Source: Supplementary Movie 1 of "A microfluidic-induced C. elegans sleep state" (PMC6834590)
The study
The authors load adult C. elegans into small fluid-filled chambers, film them, measure how much they move, and test how the animal's surroundings and internal state affect its behaviour.

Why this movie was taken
It is part of the basic description of behaviour in the large chamber (500 µm wide, about 0.1 µL), which leaves room to swim. The animal should be a wild-type (N2) day 1 adult in M9 buffer without food at about 22 °C, the standard conditions; no stimulus is described. Bottom: video with the background subtracted, so the worm is bright on black; white lines outline the chamber. No fluorescent marker is described. Top: green trace of activity (0 to 1, arbitrary units), from pixels that change between consecutive frames; traces are normally smoothed over 20 s. The whole trace is drawn from the start and a vertical white line marks the current time. The red dashed line appears to be the authors' activity threshold (0.15 for this chamber). Standard imaging is 3 frames per second; the time bar is 50 s. There is no clock and no length scale bar.

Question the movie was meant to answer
How do the worm's movement and posture behave over time in this chamber, and how does the activity trace relate to what the worm is doing?

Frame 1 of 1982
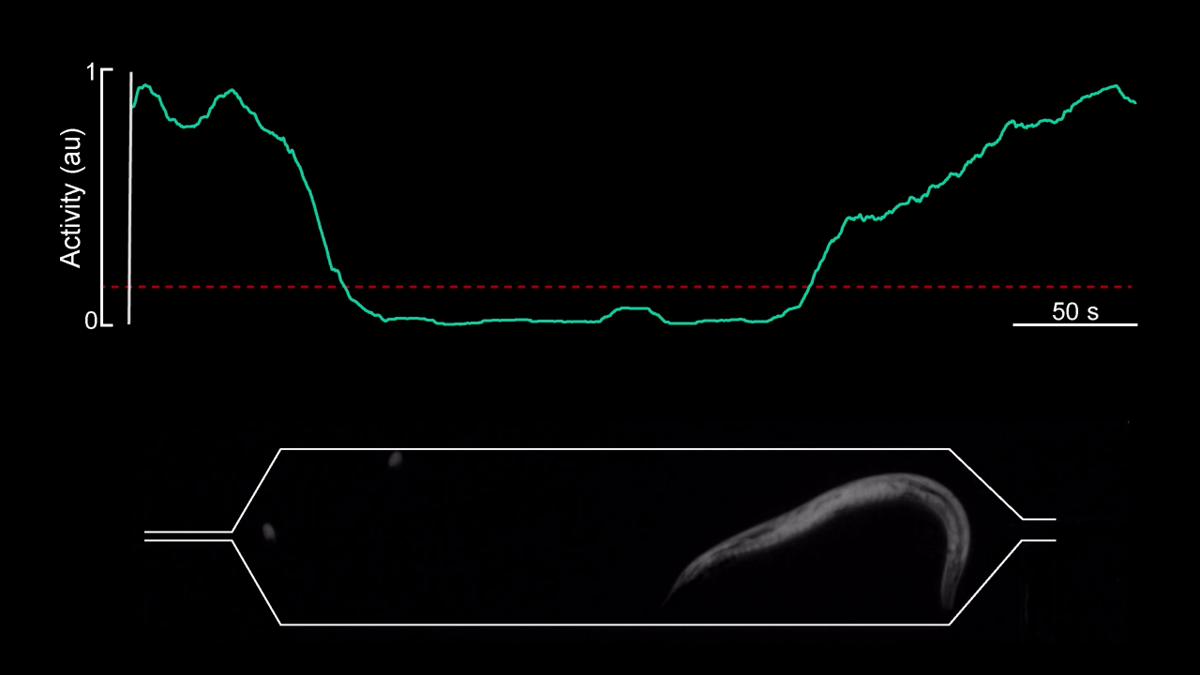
An adult C. elegans is in an active state at the start, with its body bent into a deep curve at the anterior. The fine, pointed end is the tail, so the blunter end near the tapered chamber wall is probably the head. A single still cannot show movement, but the activity trace begins at about 0.85, far above the threshold, and the asymmetric bend fits a swimming stroke.

In C. elegans generally, cholinergic motor neurons contract body-wall muscle on one side while GABAergic neurons relax the opposite side. Proprioceptive feedback helps propagate the alternating bends, and in liquid these become fast, C-shaped strokes. Premotor interneurons set direction, and neuromodulatory neurons, including the sleep-promoting RIS, can shift the whole network between activity and quiescence.

The chamber gives this animal room to swim but no food, and two small bodies at its far end are probably laid eggs. The experiment asks whether the motor state stays constant without any described stimulus. The pre-drawn trace says it will not: activity falls below threshold after roughly 85–90 s, stays there for about three minutes, then climbs back. Whether that trough is sleep-like quiescence, fatigue or simple pausing cannot be judged yet; posture and the manner of recovery will help.

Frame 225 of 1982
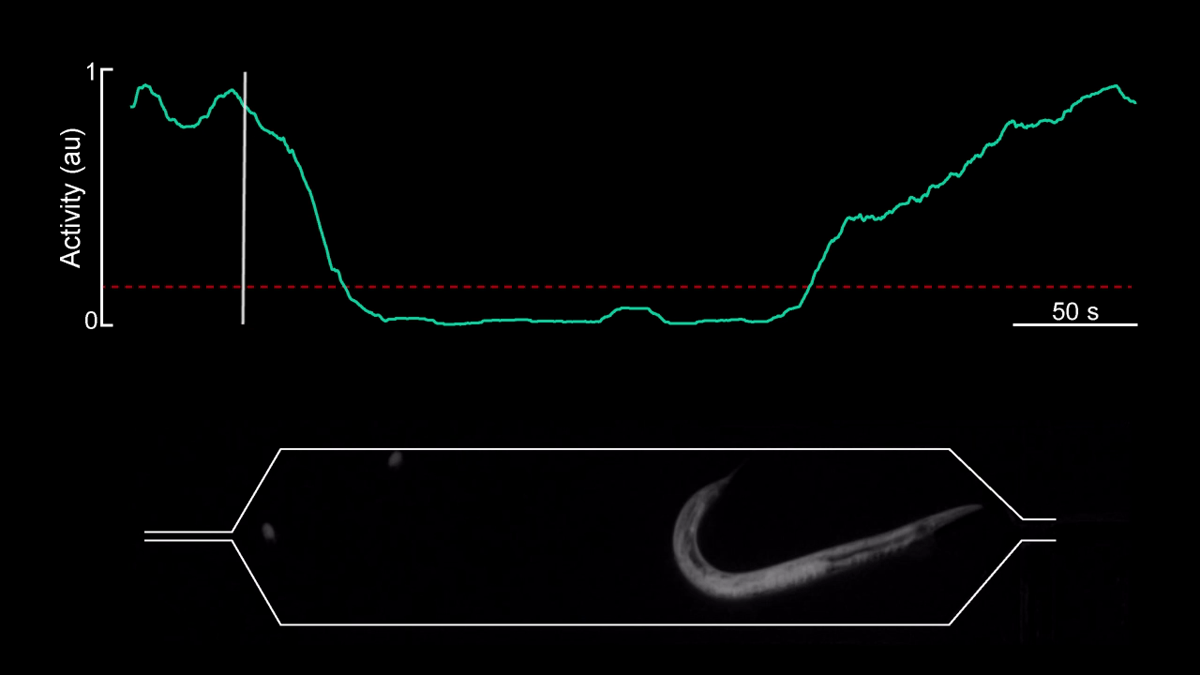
The worm stays in a vigorous motor state for these roughly 46 s by the time bar, and it repeatedly reverses the way it faces. Its body-wall muscles pass through deep C shapes, multi-bend S shapes and one nearly closed loop, and the deep bend is now in the posterior half while the anterior is nearly straight. Bends on both sides fit a motor circuit that is still alternating contraction and relaxation, although with one new posture every 1.6 s stroke rate and wave direction cannot be read.

At about 11 s the head swings from the tapered end toward the open chamber and the body then folds into the loop, an omega-like reorientation. For most of the next 9 s the blunt head faces the open side and the whip-like tail the taper. By about 21 s the head is back at the tapered end, where it probes for the rest of the interval. The animal makes little net progress because it keeps turning in place, with both ends at times meeting a wall. A rounded dark structure behind the head tip is probably the pharyngeal terminal bulb, which strengthens the head assignment.

Activity varies only between about 0.78 and 0.95, so the dip reflects modulation within active behaviour. The trace is just starting down, but posture shows no quiescence yet.

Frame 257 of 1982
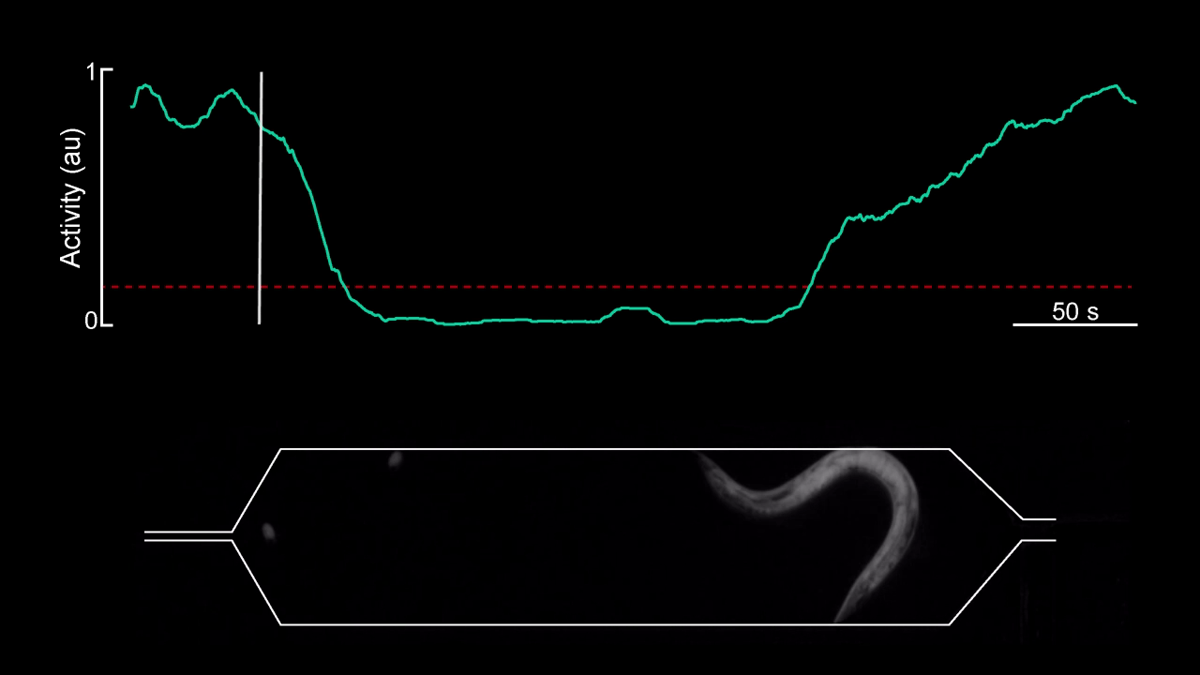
The worm is still swimming hard and now turns end for end, more than once, in about 6.5 s by the time bar. Within one 1.6 s step the head leaves the tapered end and faces the open chamber, with the fine tail whip now at the taper. The body then closes into a loop in which head crosses tail, and it reopens as an S with the head curled back toward the tapered end. The loop is therefore an omega-like turn, the deep bend *C. elegans* uses to reorient, and not just an exaggerated stroke. In crawling worms, deep coils of this kind come from a strong pulse of curvature added to the normal body wave (PMC5030097).

In the last step, the anterior bend appears to move to midbody as the older, opposite bend shifts toward the tail. That suggests a head-to-tail wave, the pattern of forward thrust, though a missed cycle could mislead. The midbody presses on one side wall while the head reaches the other, so contact may also shape the bends.

Activity slips only from about 0.86 to 0.79 without any visible loss of muscle drive. The trace trails the movement by several seconds, so this small fall reflects strokes already made.

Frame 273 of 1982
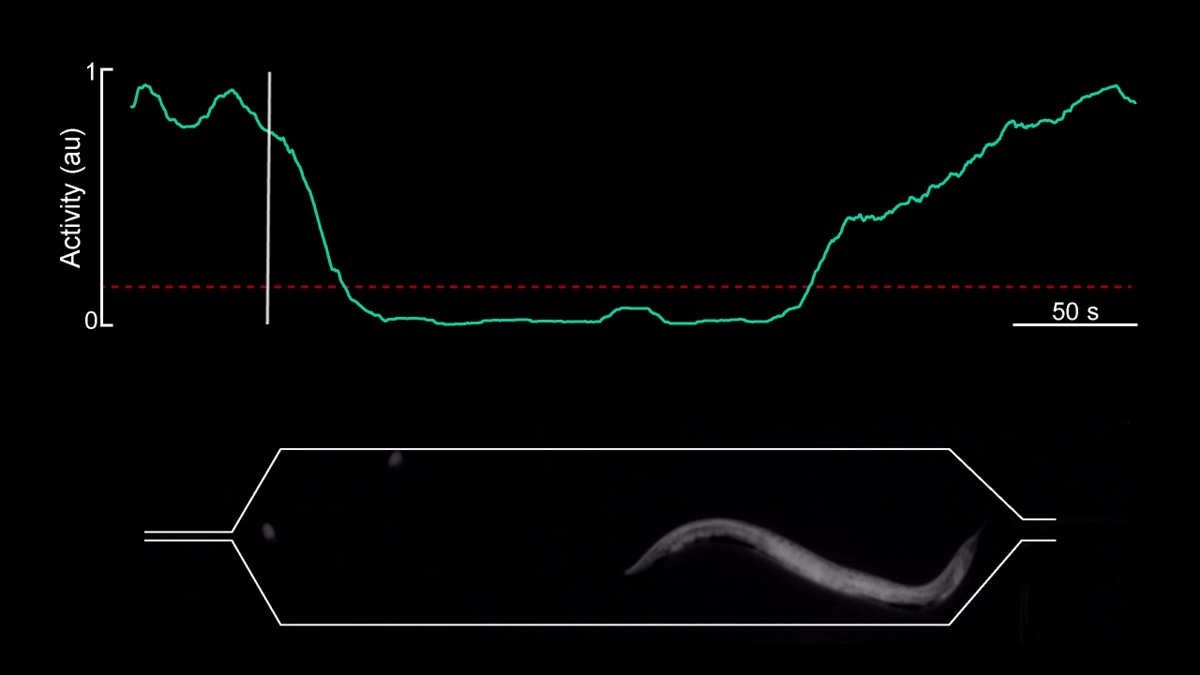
The worm turns again, and its head now faces the long, open part of the chamber. Over about 3 s by the time bar, the head leads along the side wall while the rest of the body follows around the deep bend. The fine-tipped tail is drawn through the region the midbody had occupied, then swings into the tapered end. Each earlier excursion toward the open side was followed by a return to the taper, so this could be one more about-turn rather than a lasting change of course.

The body then relaxes into a shallow S with a sharper bend near the tail. This fits a bending wave passing backward as the motor circuit returns from turning to forward thrust, in a wall-guided, crawl-like gait, although the sampling is sparse.

Activity is still about 0.76, so a shallower posture does not yet mean quiescence. Reorientation and the slow fall in activity are close in time, but nothing here links them causally.

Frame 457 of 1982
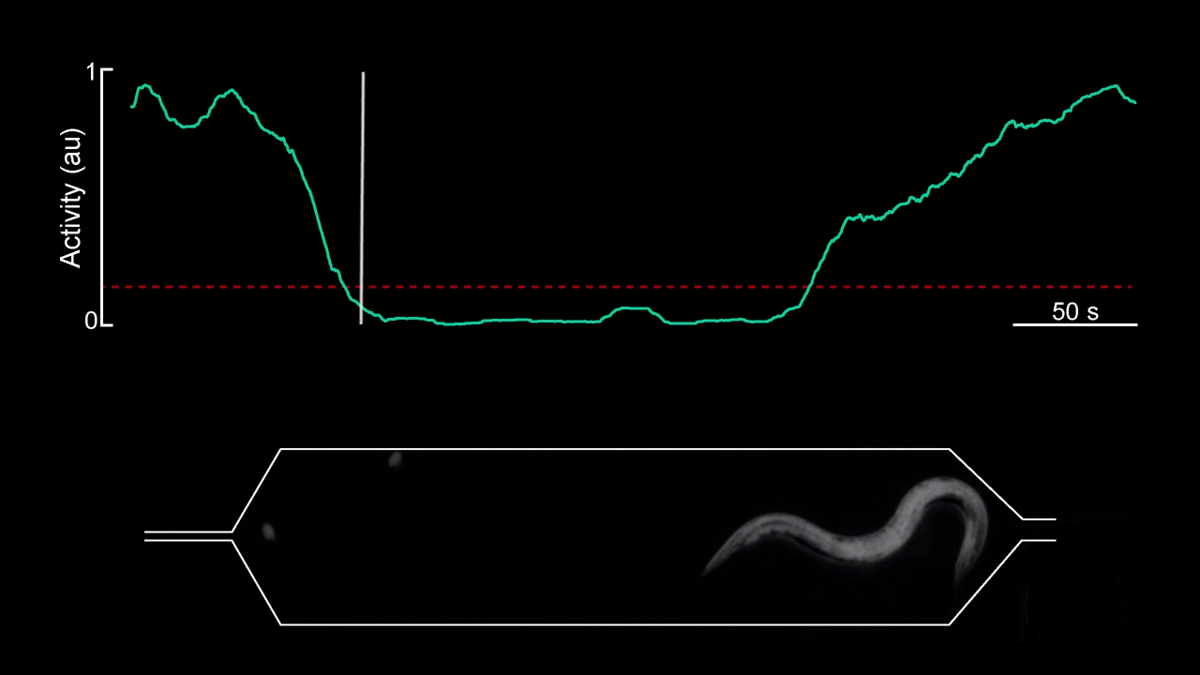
The worm switches from swimming to immobility, and its last strokes carry it backward. After a deep C it first advances about a quarter of its body length into the open chamber, at about 61–64 s by the time bar. It then gives up that ground over the next 7 s while its bends shift from tail to head, the wave that drives a reversal. The wave slows and, by about 74 s, freezes in mid-cycle as an S with a deeply hooked tail.

The motor rhythm has probably been suppressed. Activating RIS artificially in other worms freezes the body bends in place while muscle tone is kept, and RIS also promotes stops and reversals (PMC6736843), so RIS is a candidate here, but this movie cannot show which neurons act. The retained curvature argues against full relaxation, though passive stiffness could contribute.

For another 11–12 s the rigid S still slides tailward by about a sixth of its length, then stops abruptly as the posterior nears the tapered walls. A body this small cannot coast, so weak fluid flow is a possible cause, although the probable eggs at the far end do not move.

Activity crosses threshold at about 87 s, some 13 s after the bends freeze, and is now about 0.07. The slide itself changes pixels and smoothing trails behind, so a fairly abrupt stop becomes a gradual decline. Sleep remains unproven without testing arousal.

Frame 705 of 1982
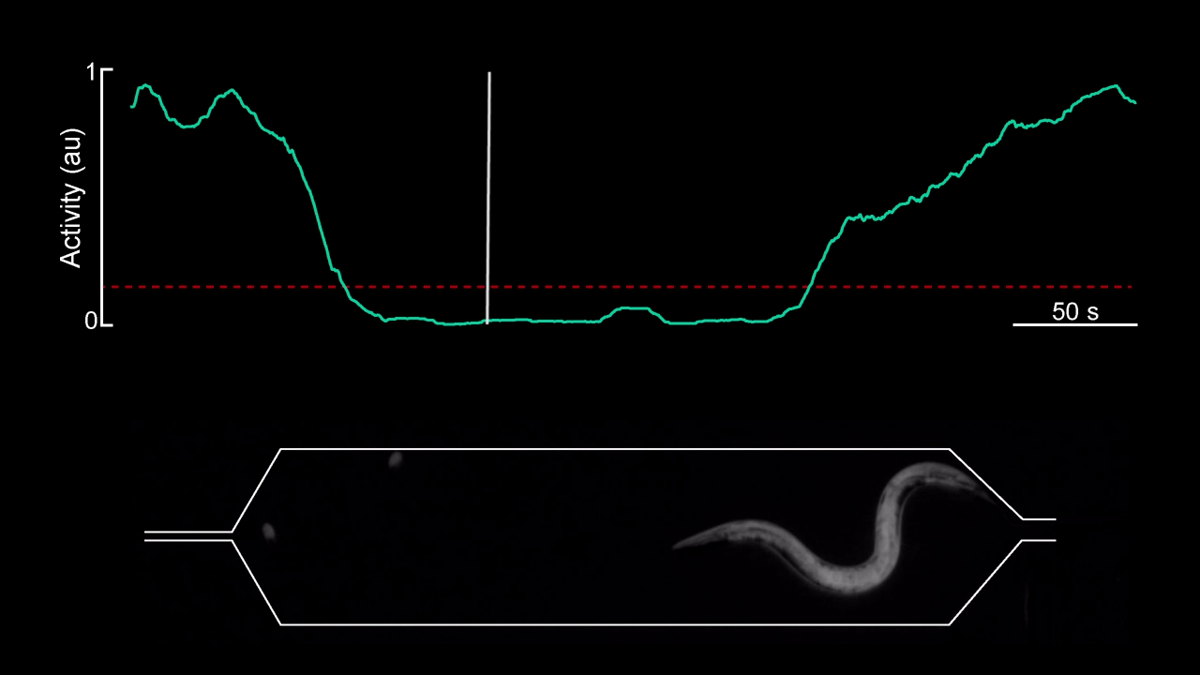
The worm remains quiescent for the next 51 s or so, with no swimming stroke, but its resting S slowly changes shape. The tail hook opens, fastest at about 98–105 s and steadily afterwards, from roughly 165° of total bend to 110°. At the same time the midbody bend deepens from about 75° to 120° and its border creeps toward the tail, while the anterior bend hardly changes. Simple relaxation would flatten every bend, so this is probably a slow redistribution of muscle tone along the body, although passive elasticity and wall contact could contribute. In other work, adult worms resting between swimming bouts in liquid hold a characteristic sharply bent posture (PMC7478975), which this S resembles.

The posterior bend meets the side wall and later leaves it as the whole S edges headward by less than a tenth of its length. With no stroke to drive it, slow recoil from the wall or drift explains this better than forward locomotion.

Activity has now been below threshold for nearly a minute and sits at about 0.02, so slow posture changes barely register in it. That duration favours a sustained quiescent state over a momentary pause, but fatigue remains possible and sleep would require testing arousability and reversibility.

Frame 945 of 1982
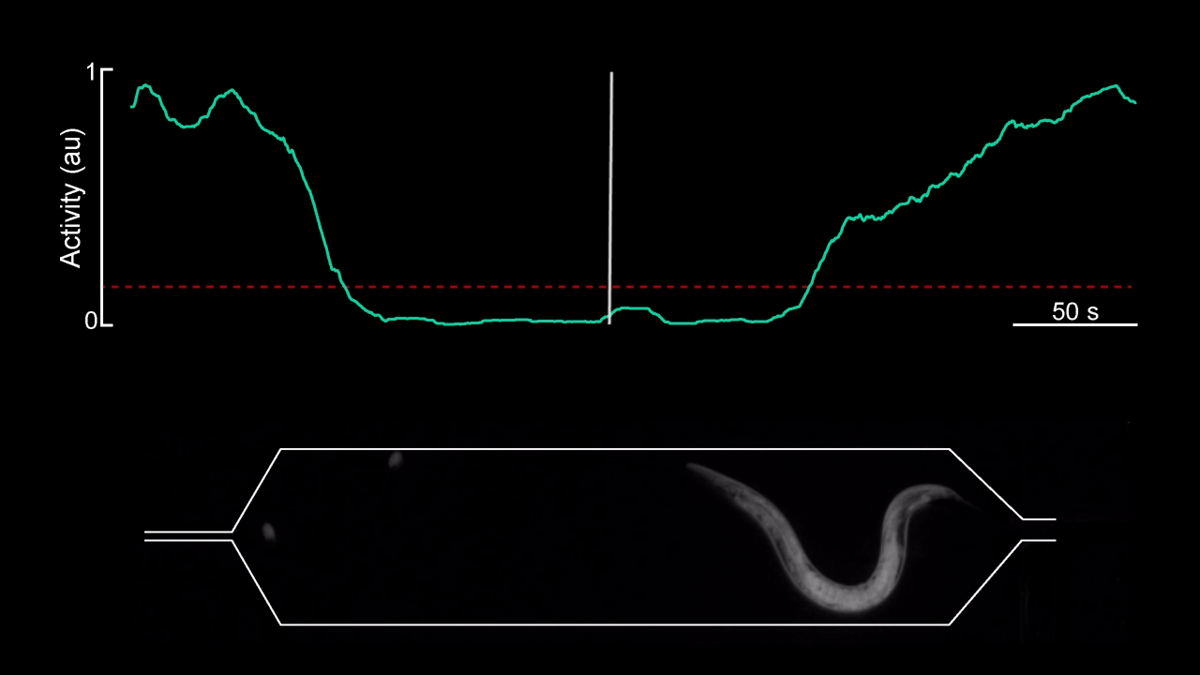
The worm remains quiescent for most of another 50 s, now nearly 1 min 50 s below threshold, while its head slowly swings out; in the last 3 s a quick movement breaks in. During the slow phase the anterior bend flattens from about 60° to 37°, the midbody bend deepens slightly and the tail bend opens slightly. Together these carry the head across roughly 0.4 of the chamber's width toward the side wall, moving faster in the second half. No bend travels along the body, so this is not a swimming stroke. Anterior muscle tone is probably falling while the midbody keeps its own, though a weak, slow contraction on the opposite side could look the same.

At about 191–192 s the animal jerks: within one 1.6 s step the head jumps the rest of the way to the wall and the posterior changes shape, so that the tail comes off the tapered wall. By the current posture the head is already swinging back. A change this sudden after such slow creep points to a pulse of muscle contraction rather than recoil or drift.

Activity is only just rising from about 0.02 to 0.04, because the smoothed trace trails the movement. The jerk is real but small, so it is not yet evidence of waking.

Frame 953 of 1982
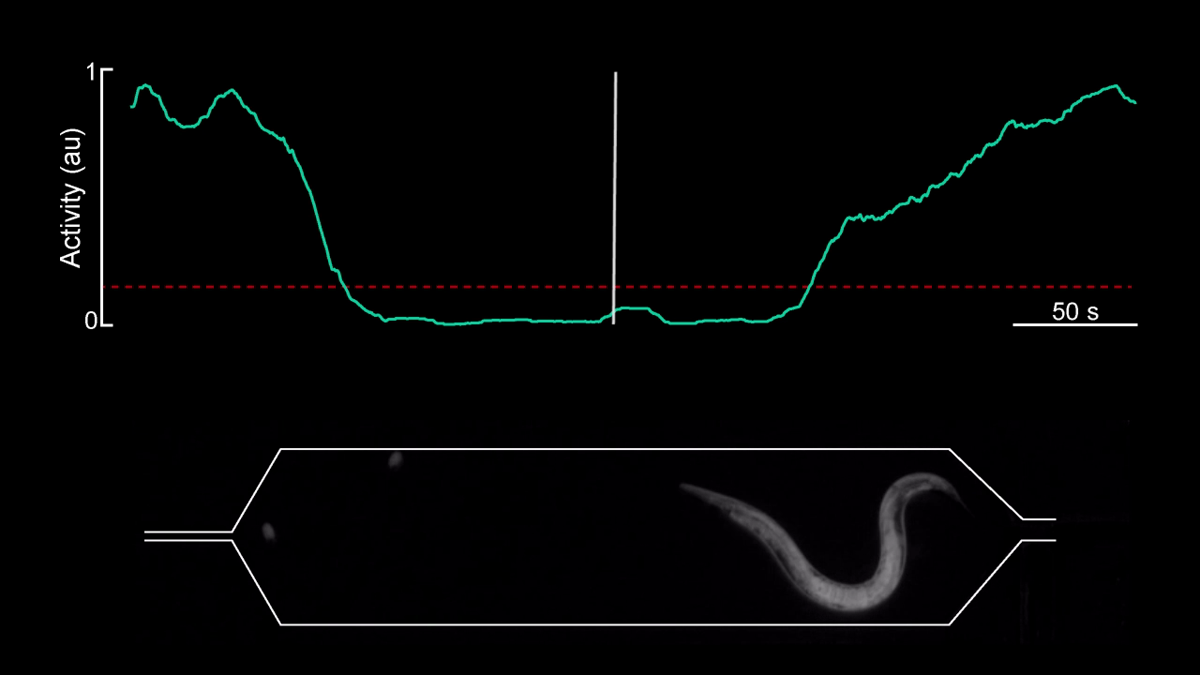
The worm continues the small, fast movement that began a few seconds earlier, but it does not resume swimming. Within about 1.6 s by the time bar, the head swings back from the side wall by about an eighth of the chamber's width, several times faster than the slow sweep that had carried it there. The tail hook tightens, from roughly 95° to 120° of bend, and goes past its shape before the jerk. The midbody bend stays in place and unchanged, so no head-to-tail wave is evident.

Relaxation alone would not easily tighten the tail bend, so posterior body-wall muscle probably contracted. Head and tail are moving while the trunk between them is still, which looks like a short burst of motor drive that fails to recruit the locomotor rhythm, although drift or recoil could add to the head swing.

Activity is near 0.05, still below threshold. The trace shows this as a low, roughly 20 s bump, which fits one brief movement spread by smoothing, and because activity then falls again, it looks like a twitch or partial arousal rather than sustained waking.

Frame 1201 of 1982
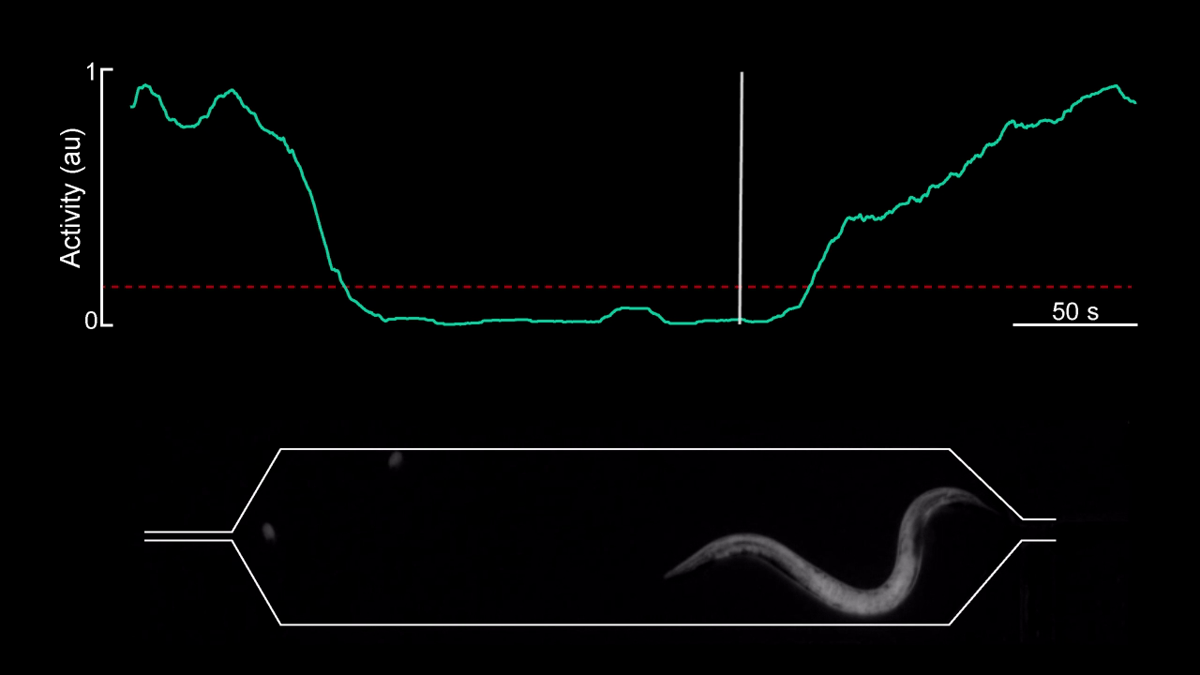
The worm finishes its brief movement with a postural reset, then returns to quiescence. Almost all of the reset happens in one 1.6 s step, at about 197 s by the time bar: the head swings farther from the side wall and the nearly straight anterior regains a bend of about 75°, then settles near 63° by 200 s. Passive relaxation would not restore a bend so fast, so anterior body-wall muscle probably contracted. The whole event lasts about 10 s, passes from jerk to tail to head, and does not develop into repeated swimming strokes.

For the next 46 s or so the S shape persists. The anterior bend holds steady, the midbody bend slowly opens from about 135° to 117°, and the tail leaves the side wall, with one small extra shift at about 230–233 s. The two ends edge slightly apart as the S opens, and the body as a whole barely moves. Muscle tone thus seems to be redistributed rather than uniformly lost, although drift and elastic recoil could contribute.

Activity falls from the small bump back to about 0.02, supporting a single smoothed event. The worm has now been below threshold for about 2 min 40 s: its rest outlasts this apparently spontaneous movement, but arousability remains untested.

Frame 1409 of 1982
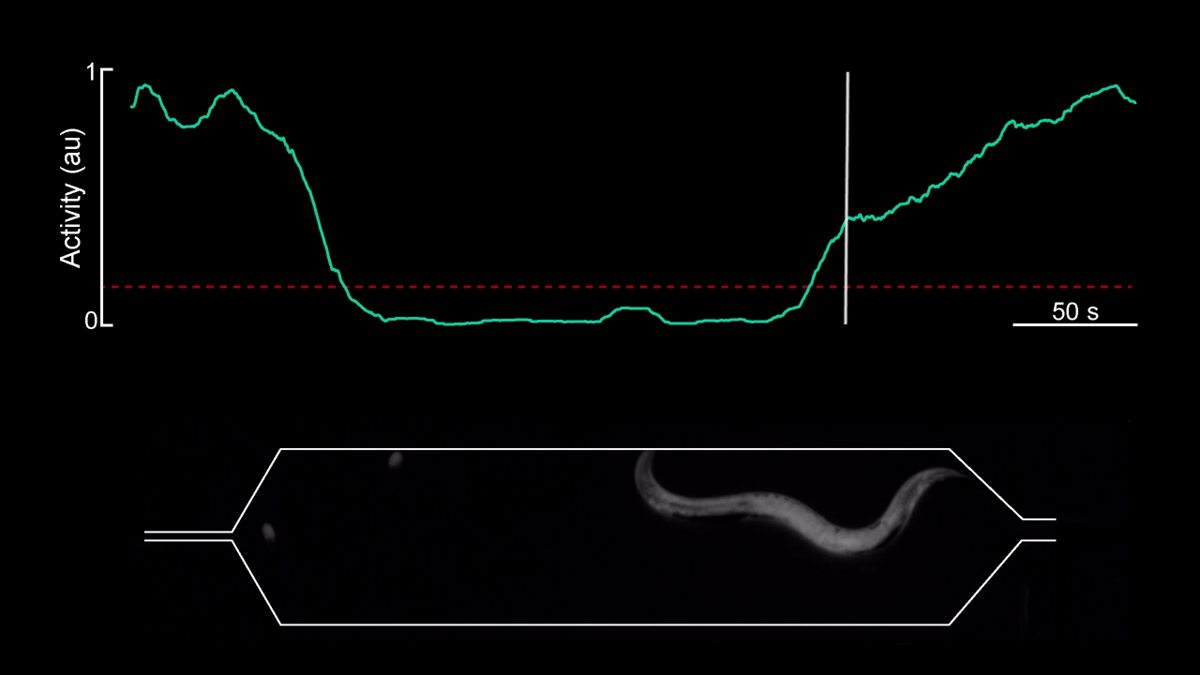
The worm leaves quiescence from the front, with its head and neck becoming active before the rest of the body. The S posture holds for about 11 s; at about 13 s, near 260 s by the time bar, the head tip bends the opposite way. Over the next 11–12 s this new bend creeps from the tip back through about the first fifth of the body, a slow head-to-tail spread. The head then swings quickly and repeatedly from side to side, touching the side wall, while the midbody and tail largely keep their resting bends. Only in the last 6–8 s does the old midbody bend begin to shallow and shift tailward, and the body edges headward by about a tenth of its length. Unlike the earlier brief movement, this drive persists and begins to recruit the trunk.

Head motor circuits probably escape inhibition first, with trunk recruitment following, perhaps through proprioceptive coupling. Activity crosses threshold at about 274 s, some 14 s after head movement starts, and reaches about 0.41, reflecting partial-body motion and smoothing. The quiescence, about 3 min 7 s below threshold, is thus spontaneously reversible, arguing against lasting injury or paralysis; recovery from fatigue remains possible, and arousability remains untested.

